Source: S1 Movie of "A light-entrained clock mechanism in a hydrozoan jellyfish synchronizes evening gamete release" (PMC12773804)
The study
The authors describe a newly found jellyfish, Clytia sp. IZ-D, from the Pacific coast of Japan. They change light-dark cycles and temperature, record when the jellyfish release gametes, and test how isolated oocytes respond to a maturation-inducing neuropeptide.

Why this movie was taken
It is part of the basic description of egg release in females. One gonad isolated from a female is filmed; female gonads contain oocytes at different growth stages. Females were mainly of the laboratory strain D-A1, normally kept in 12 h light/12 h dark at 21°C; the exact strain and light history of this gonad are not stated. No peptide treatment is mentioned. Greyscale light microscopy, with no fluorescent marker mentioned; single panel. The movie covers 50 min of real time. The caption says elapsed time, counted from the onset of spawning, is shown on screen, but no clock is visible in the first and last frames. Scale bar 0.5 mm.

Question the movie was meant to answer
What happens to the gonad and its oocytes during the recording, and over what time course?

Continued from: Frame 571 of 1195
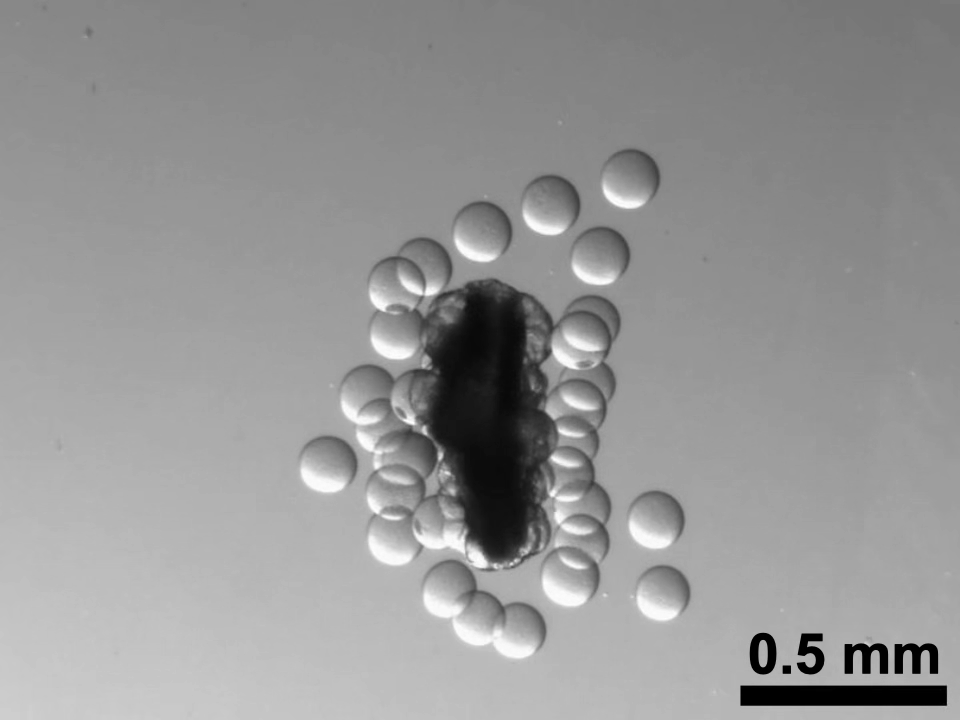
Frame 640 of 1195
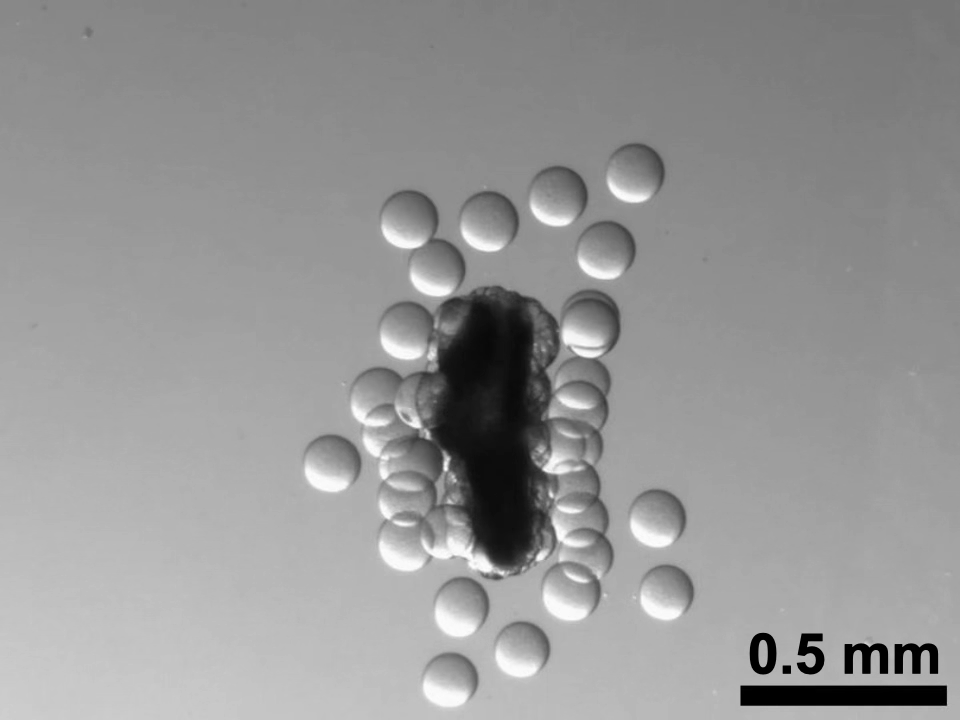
The ovary yields one more ripe egg to view late in the wave, about 16 minutes after onset. On the flank opposite the large retained body, an egg-sized sphere that already lay partly behind the tissue slides outward over a minute or so, leaving a small lumpy remnant at the rim and overlapping an egg already there. Its edge is smooth from the start and no beaded layer peels off it, so whether it has just left the ectoderm or was freed earlier and hidden behind the ovary cannot be told. The core narrows only slightly, with no sudden squeeze. The retained body and the smooth egg near the end opposite the original neck stay put.

The released eggs are mostly settling. Beyond that end, the middle egg of the chain shifts about 0.17 mm outward, mainly in half a minute, then stops. At the other end, one egg slides slowly across its neighbour, then quickly drops beside it. Both pairs lose their overlap, so stacked eggs slipping off one another explains such moves better than expulsion.

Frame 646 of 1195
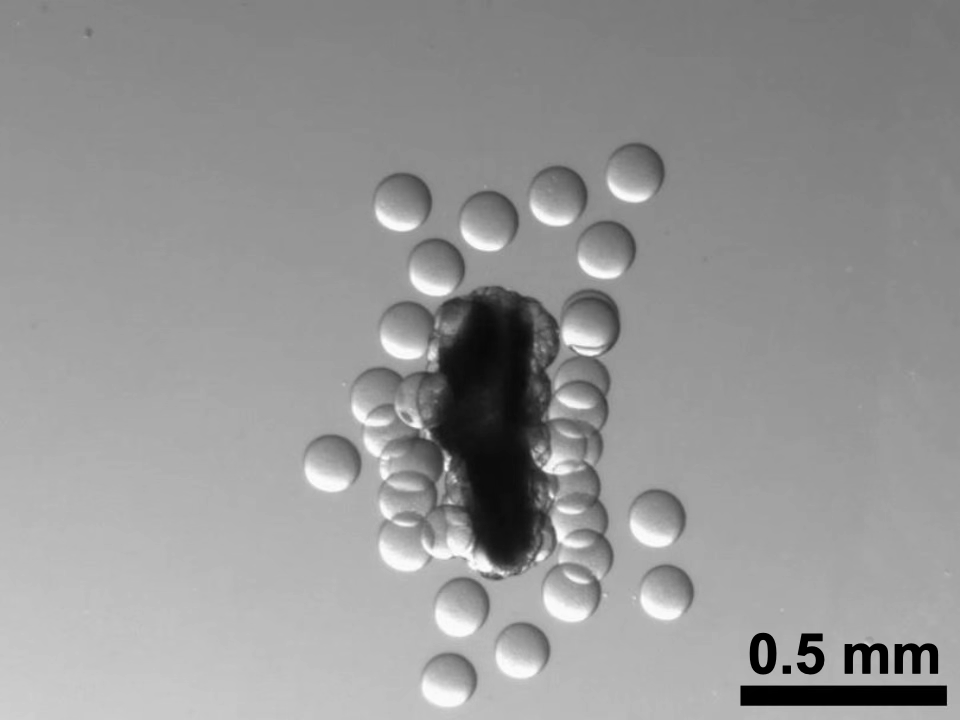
The ovary releases no further egg over these 15 seconds or so. Its core and lumpy rim of presumed growing oocytes keep their shape, so it is in a pause. The large retained body still sits on its flank. A small dark lens near its outer edge lies where it overlaps a neighbouring transparent egg, so it says nothing about a nucleus or about the body's maturity.

The egg that had just dropped beside its neighbour near the wider end, where the neck was, moves another 45 µm or so outward, mostly in the first seven seconds, then stops. The neighbour barely moves. The pair goes from touching to a clear gap of about 40 µm, so the egg is probably still sinking and sliding sideways as it reaches the bottom, perhaps helped by a local current. Contact with the neighbour alone would not open that gap, and water drag stops cells this small almost instantly, so settling or flow must carry it.

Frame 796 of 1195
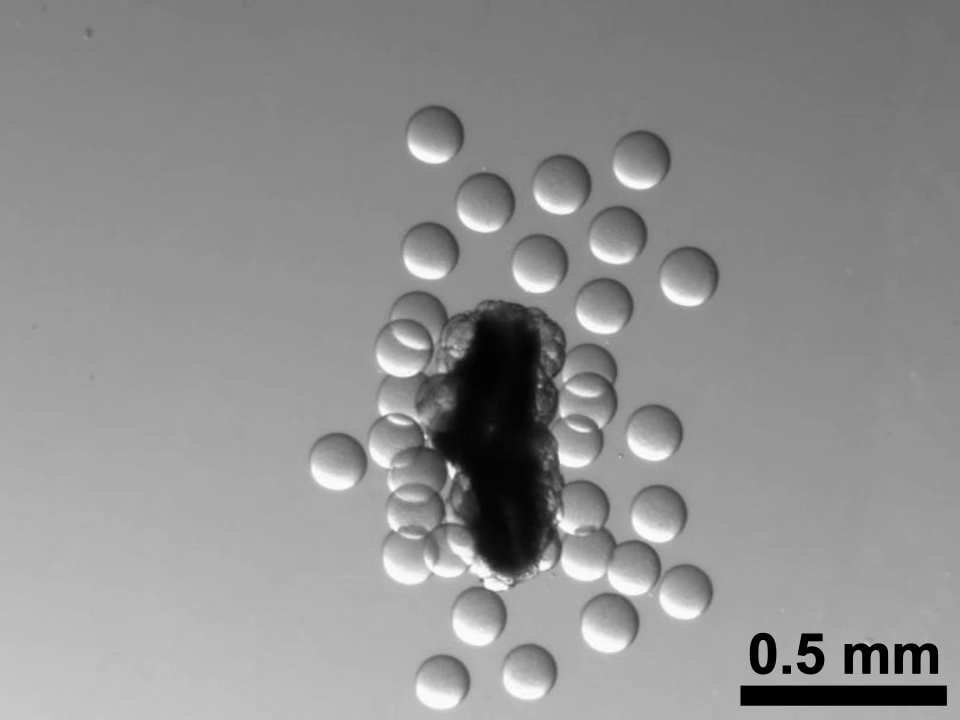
The ovary sheds few if any new eggs in this interval, but eggs that lay against or behind it keep sliding into view until almost 25 minutes after onset. At the wider end, a rounded shadow about the size of an egg climbs over the tip of the core for some two and a half minutes, then emerges as a smooth egg just beyond it. On one flank the large retained body slides off the tissue onto its neighbours, leaving a small lumpy remnant, and that row gains one egg. No cover is seen peeling from either, so they may be late releases from hidden faces or eggs freed earlier and trapped under the ovary.

Later the core seems to bulge toward the same flank. The bulge has the curve of an egg and lightens as it clears the core, until a translucent, egg-sized body lies over the rim at the end. It looks textured because the lumpy rim shows through it. It is therefore probably another egg passing behind or over the tissue; the core's area and length barely change, so contraction or a roll explains it less well.

Two stacked pairs elsewhere also come apart, each within one to two minutes. They add spread, not new eggs.

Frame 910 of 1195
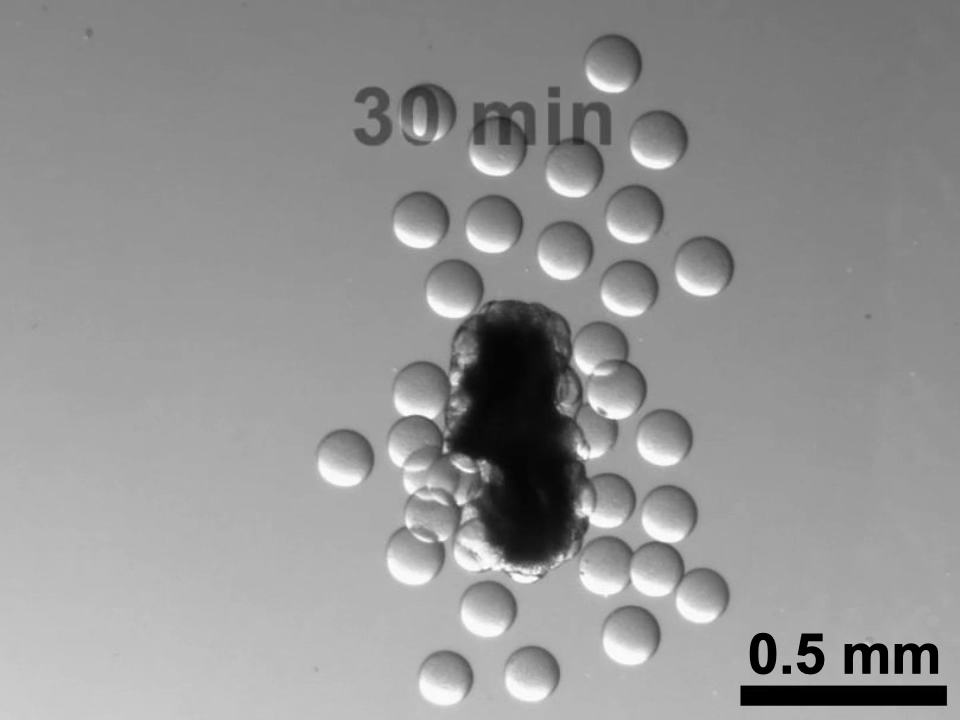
The ovary hands one more egg to the free group as its label reaches 30 minutes, and the path of that egg shows how late arrivals can arise without fresh release. The translucent body on the flank slides along the rim for about a minute, rounds the wider end and comes out beyond it as a smooth, full-sized egg. Its texture disappears as it leaves the lumpy rim, so it was an egg lying over or under the tissue, not a growing oocyte. When it left its ectoderm is not shown.

The egg then travels at least 0.5 mm outward in some three minutes, near 3 µm per second, overlapping several neighbours on the way. It probably passes above them in a slow current, perhaps driven by ectodermal cilia; such sustained travel is harder to explain by settling alone. Beside the notch on the flank, two stacked eggs come apart and one slides inward against the ovary, which cannot be expulsion.

The core becomes slightly wider, by less than a tenth, with little change in length. A beginning relaxation or a small turn would both explain this. The lumpy rim keeps its small bodies, as expected if growing oocytes are retained.

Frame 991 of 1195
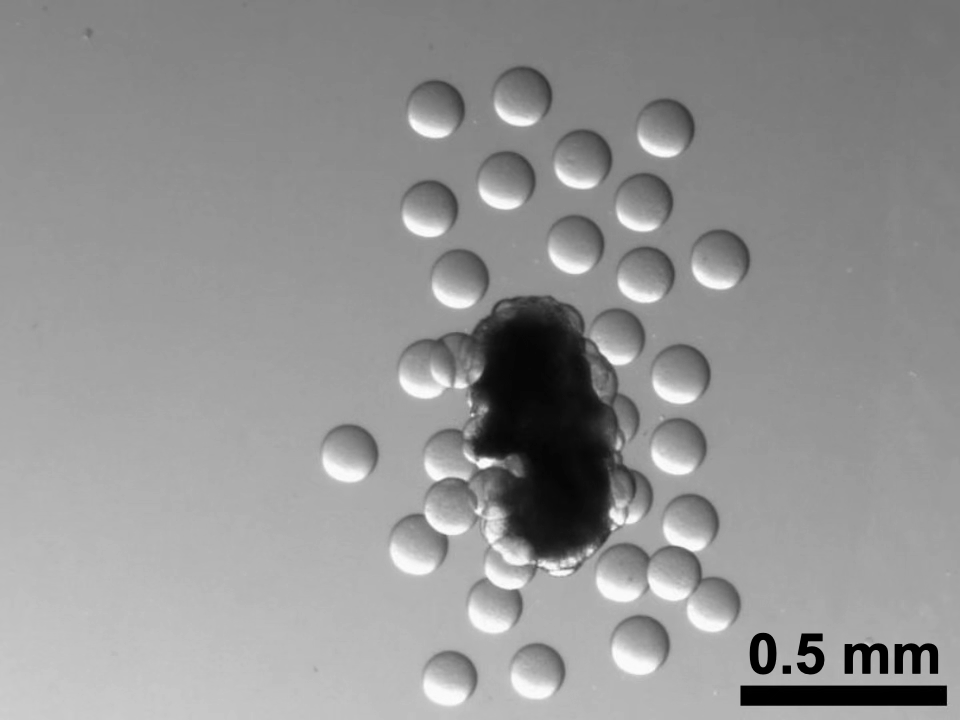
The ovary shows no new release over these three and a half minutes, so spawning has probably ended by about 33 minutes after onset. Free eggs leave or rearrange, but my count rises on neither flank. The smooth egg that clears the end farthest from the largest egg group is the one that has lain against the rim there for some 20 minutes; it slips round the end as the ovary shifts about 60 µm sideways.

The egg that was travelling outward keeps a steady 2.5 µm per second or so and leaves the view, while two eggs behind it move about 0.1 mm the same way. This supports a slow current, perhaps from cilia or convection. On the flank with the notch, one egg rides across its neighbour and then slips in against the ovary, mostly in the last minute. Such inward movement cannot be expulsion.

The core nearly keeps its length but widens by more than a tenth. This is the reverse of the narrowing that accompanied spawning, so the wall may be relaxing, although a turn of the ovary would widen its outline too. The lumpy rim persists, as expected if growing oocytes are retained.

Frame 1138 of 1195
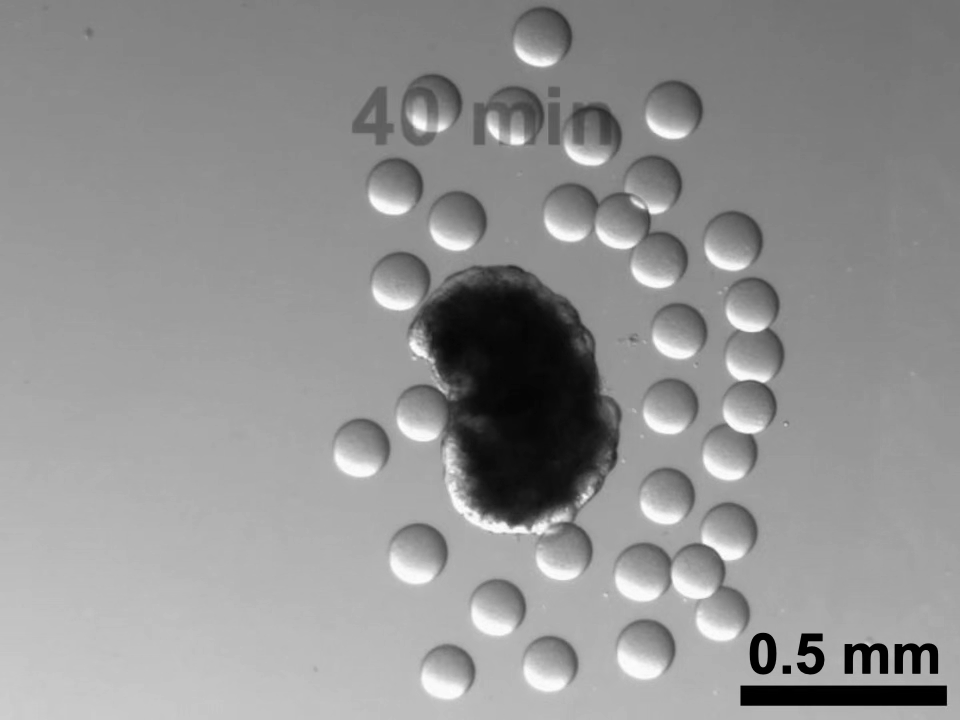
The ovary is now largely spent and its wall is relaxing. From about 33 to 40 minutes after onset, the core widens by about a quarter while shortening only about 5%, and the organ becomes bean-shaped. This largely undoes the narrowing seen during spawning, so release of a sustained contraction is a likely cause, though the ovary also turns and shifts about 0.1 mm, mostly in the last minute. The original length does not return, and the core stays opaque.

The lumpy rim smooths into a thin, finely textured layer. Ectoderm probably draws back together over emptied sites and retained growing oocytes, or is simply stretched smooth as the organ widens.

I see no egg leave the wall. Free eggs still travel, but along the ovary rather than out of it. One leaves the notched flank, rounds one end at roughly 3 µm per second and joins the group beyond. Two others pass around the opposite end, one continuing onto the far flank and outward. These curved paths suggest flow driven by ectodermal cilia, which C. hemisphaerica ovaries carry (PMC5756024), though cilia are not resolved here. They also show that a free egg can pass close along the ovary and reappear elsewhere.

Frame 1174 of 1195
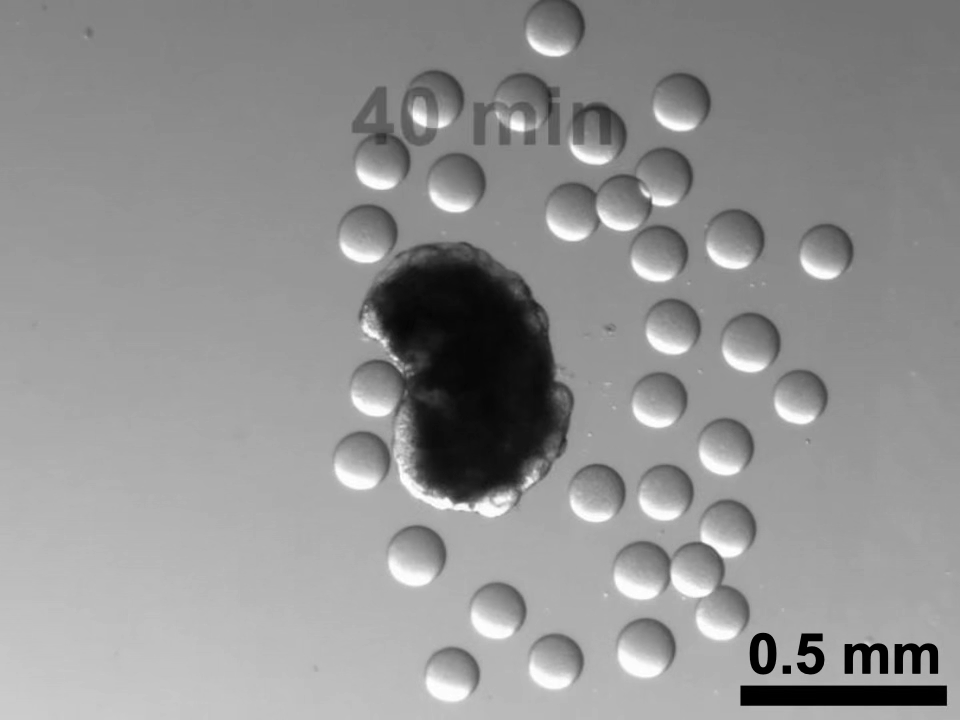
The ovary releases no new egg over these 90 seconds: the same 32 free eggs can be accounted for at both ends of the interval. Spawning has therefore probably ended, and no fully grown oocyte bulges from the wall.

The ovary now travels as a unit, about 0.13 mm away from the largest egg group, fastest in the first 15 seconds. Its bean shape and the bump on its flank hardly change, so gliding, probably driven by ectodermal cilia or a current, fits better here than rolling or contraction. The egg in its notch goes with it, pressed or stuck against the wall. Another slips clear of the rounded end, mostly in that same 15 seconds.

In the outer chain of four eggs, alternate members move outward while the other two stay nearly fixed. This fits upper eggs sliding off lower ones, although the farthest keeps drifting, suggesting flow as well. The rim stays continuous, consistent with ectoderm re-covering the ovary and retaining small oocytes.

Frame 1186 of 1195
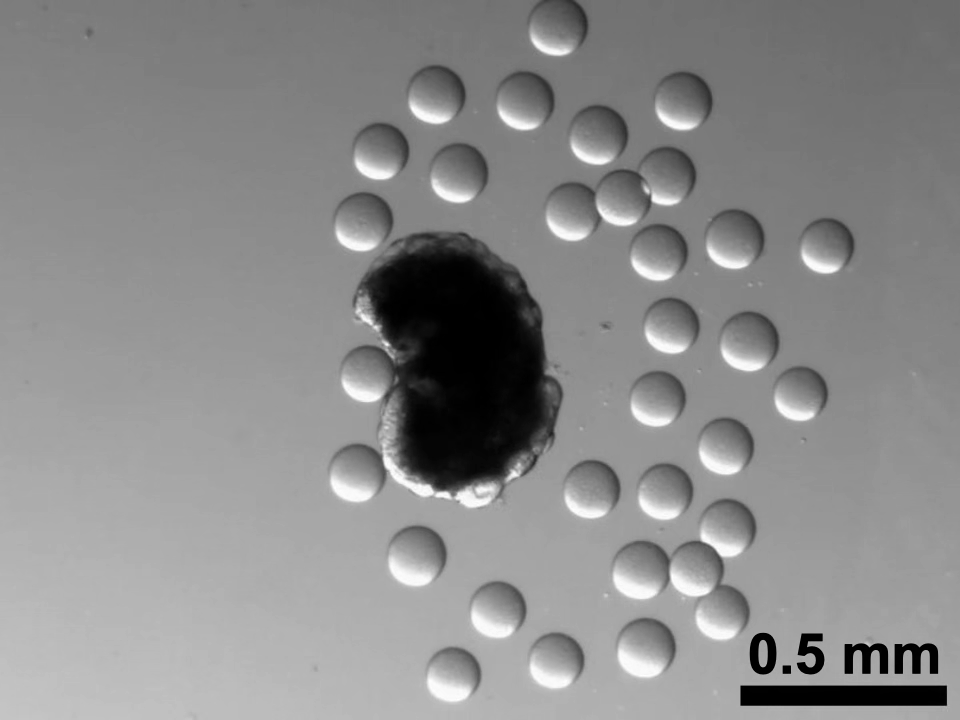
The spent ovary keeps gliding and releases nothing: the same 32 eggs lie outside over these 30 seconds or so, just past the 40-minute label. This supports the view that spawning has ended, with most eggs shed in roughly the first 13 minutes.

The organ moves about 35 µm at a nearly steady pace and turns a few degrees, while its bean shape, side bump and continuous rim persist. The egg in its notch travels with it. Eggs just ahead shift about 25 to 30 µm the same way, those farther ahead shift less, and the egg beside the rounded end slips back along the flank. The large group behind hardly moves. Such local displacement suggests that the ovary propels itself and pushes water and eggs aside, probably by ectodermal cilia. A broad current, which I had left open for the gliding, now looks less likely, although eggs resting on the bottom might resist one.

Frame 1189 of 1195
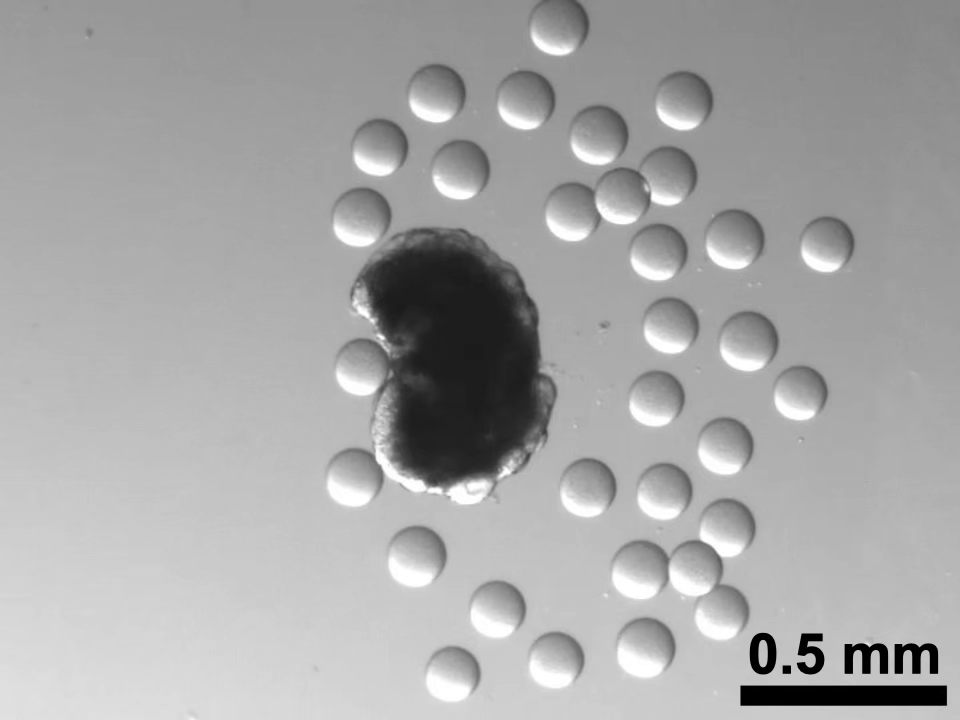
The spent ovary keeps gliding without spawning: the same 32 eggs lie outside over these 7 seconds or so, and no large oocyte newly bulges from the wall. The organ advances about 10 to 20 µm, at roughly one and a half times its average speed over the previous 30 seconds. The end nearer its side bump moves farthest, so the ovary also turns slightly while keeping its bean shape and continuous rim.

The egg in its notch stays in contact and moves with it. The eggs flanking the notch shift about 12 µm in opposite directions along the wall, while the nearest egg behind drifts about 7 µm after the ovary and most distant eggs barely move. Water parting ahead of a moving body and filling in behind it would do this, again favouring self-propulsion, probably by unresolved ectodermal cilia, over a broad current. The core's paler look reflects image-wide brightening, so it is not evidence of tissue change.

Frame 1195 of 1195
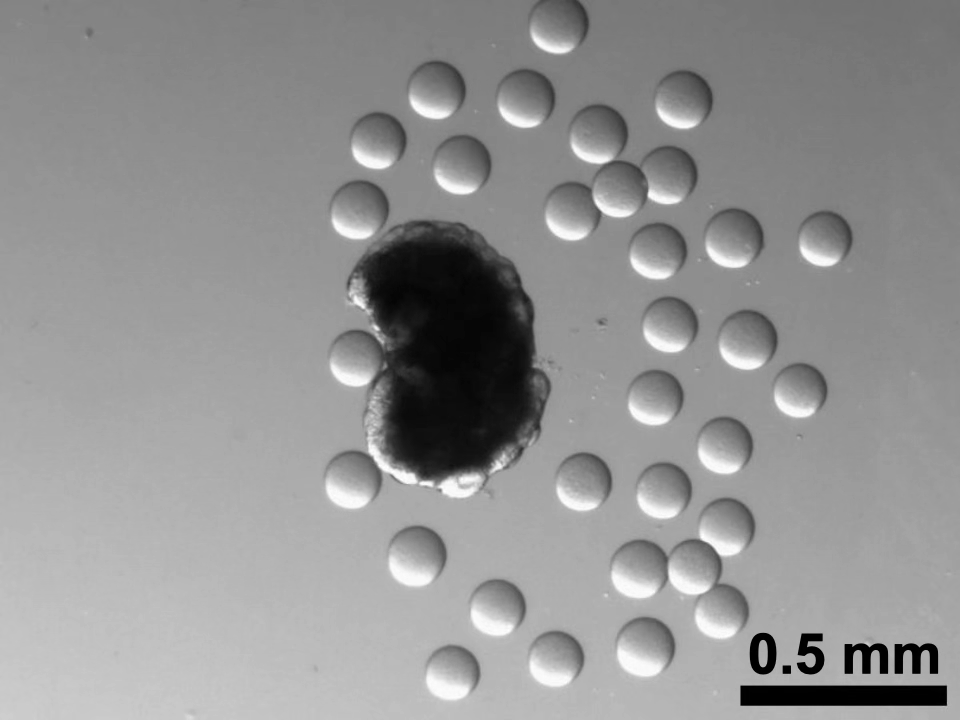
The ovary ends the movie spent: it releases nothing in these last 15 seconds or so, and the same 32 eggs lie outside. Its thin rim is continuous around the core and no fully grown oocyte bulges from it, as expected if ripe oocytes left while growing ones stayed behind. The free eggs remain smooth, round and undivided, which suggests they are unfertilised.

The ovary glides about 20 µm further, carrying the egg in its notch, while an egg behind follows and one beside the rounded end slips slightly back. However, two eggs well away from it, an overlapping one and the outermost, move about 15 µm in nearly the same direction while their neighbours barely move. I therefore dismissed a current too readily: weak flow could carry eggs raised off the bottom, and possibly the ovary, alongside any ciliary propulsion.

Overall, this isolated ovary shed most of its eggs one by one within about 13 minutes of onset, while its core narrowed and shortened. A few more eggs came into view until about 26 minutes, mostly from behind or against the ovary, so their moment of release is unknown. The ovary then widened again.

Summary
The ovary stores oocytes of mixed ages under a thin ectoderm. In *C. hemisphaerica*, neuropeptides from the gonad ectoderm restart meiosis in fully grown oocytes before release. This unlabelled movie cannot show that step, and no germinal vesicle was resolved reliably. For about 10 minutes before spawning, large oocytes (about 0.14 mm) bulged from the ovary, most under a finely beaded layer, probably ectoderm, that was there from the start. Oocytes lost this layer and left individually as smooth spheres. In the clearest case the layer slid off one side in little more than a minute and collapsed at the base. Meanwhile the opaque core shrank in outline by about 40%, narrowing by some 30% and shortening by about 15%, beginning before onset and mostly complete within 7 minutes. Most eggs were out by about 13 minutes. A few more slid into view until about 26, mostly from behind the ovary. The spent ovary then widened again, regained a thin continuous rim and glided. At the end, 32 undivided eggs lay in view; one had drifted out earlier.

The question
The isolated ovary shed its large oocytes as free eggs, asynchronously but in one main wave. Frame 1 shows a loaded ovary, frame 355 early release, frame 571 most eggs outside (about 27 or 28 of 33), and frames 991 and 1195 a depleted ovary. The movie answers clearly that release occurs and that most of it takes about 13 minutes. The end point is only partly answered, because eggs hidden behind the ovary can mimic late releases. Selective release of ripe oocytes is supported by small bodies retained in the rim, but their identity is inferred. Meiotic maturation and the trigger for release are not shown.

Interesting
1. The beaded layer opened on one side and slipped off the egg, and its loss came before the egg moved away. Ectoderm may part over each ripe egg and recoil. I am fairly sure of the sequence but not of the cell type. Membrane and actin labels, with local actomyosin inhibition, would test this.

2. The core narrowed and shortened during release, then widened by about half from its narrowest after it. The male gonad in the companion movie also shrinks by about a fifth during sperm release and recovers. The ectoderm of *C. hemisphaerica* ovaries contains muscle fibres (PMC5756024), so a slow whole-gonad contraction may help expel gametes. Confidence is moderate, because turning also changes the outline. Three-dimensional imaging, with and without a muscle relaxant, would separate the two.

3. The spent ovary glided while eggs travelled around it at about 3 µm per second. Ectodermal cilia, present in *C. hemisphaerica* (PMC5756024), could carry eggs away from the gonad. Confidence is low, since distant eggs also moved, suggesting a weak current. Tracer beads around spent, fixed and cilia-inhibited ovaries, with high-speed imaging of cilia, would separate the two.

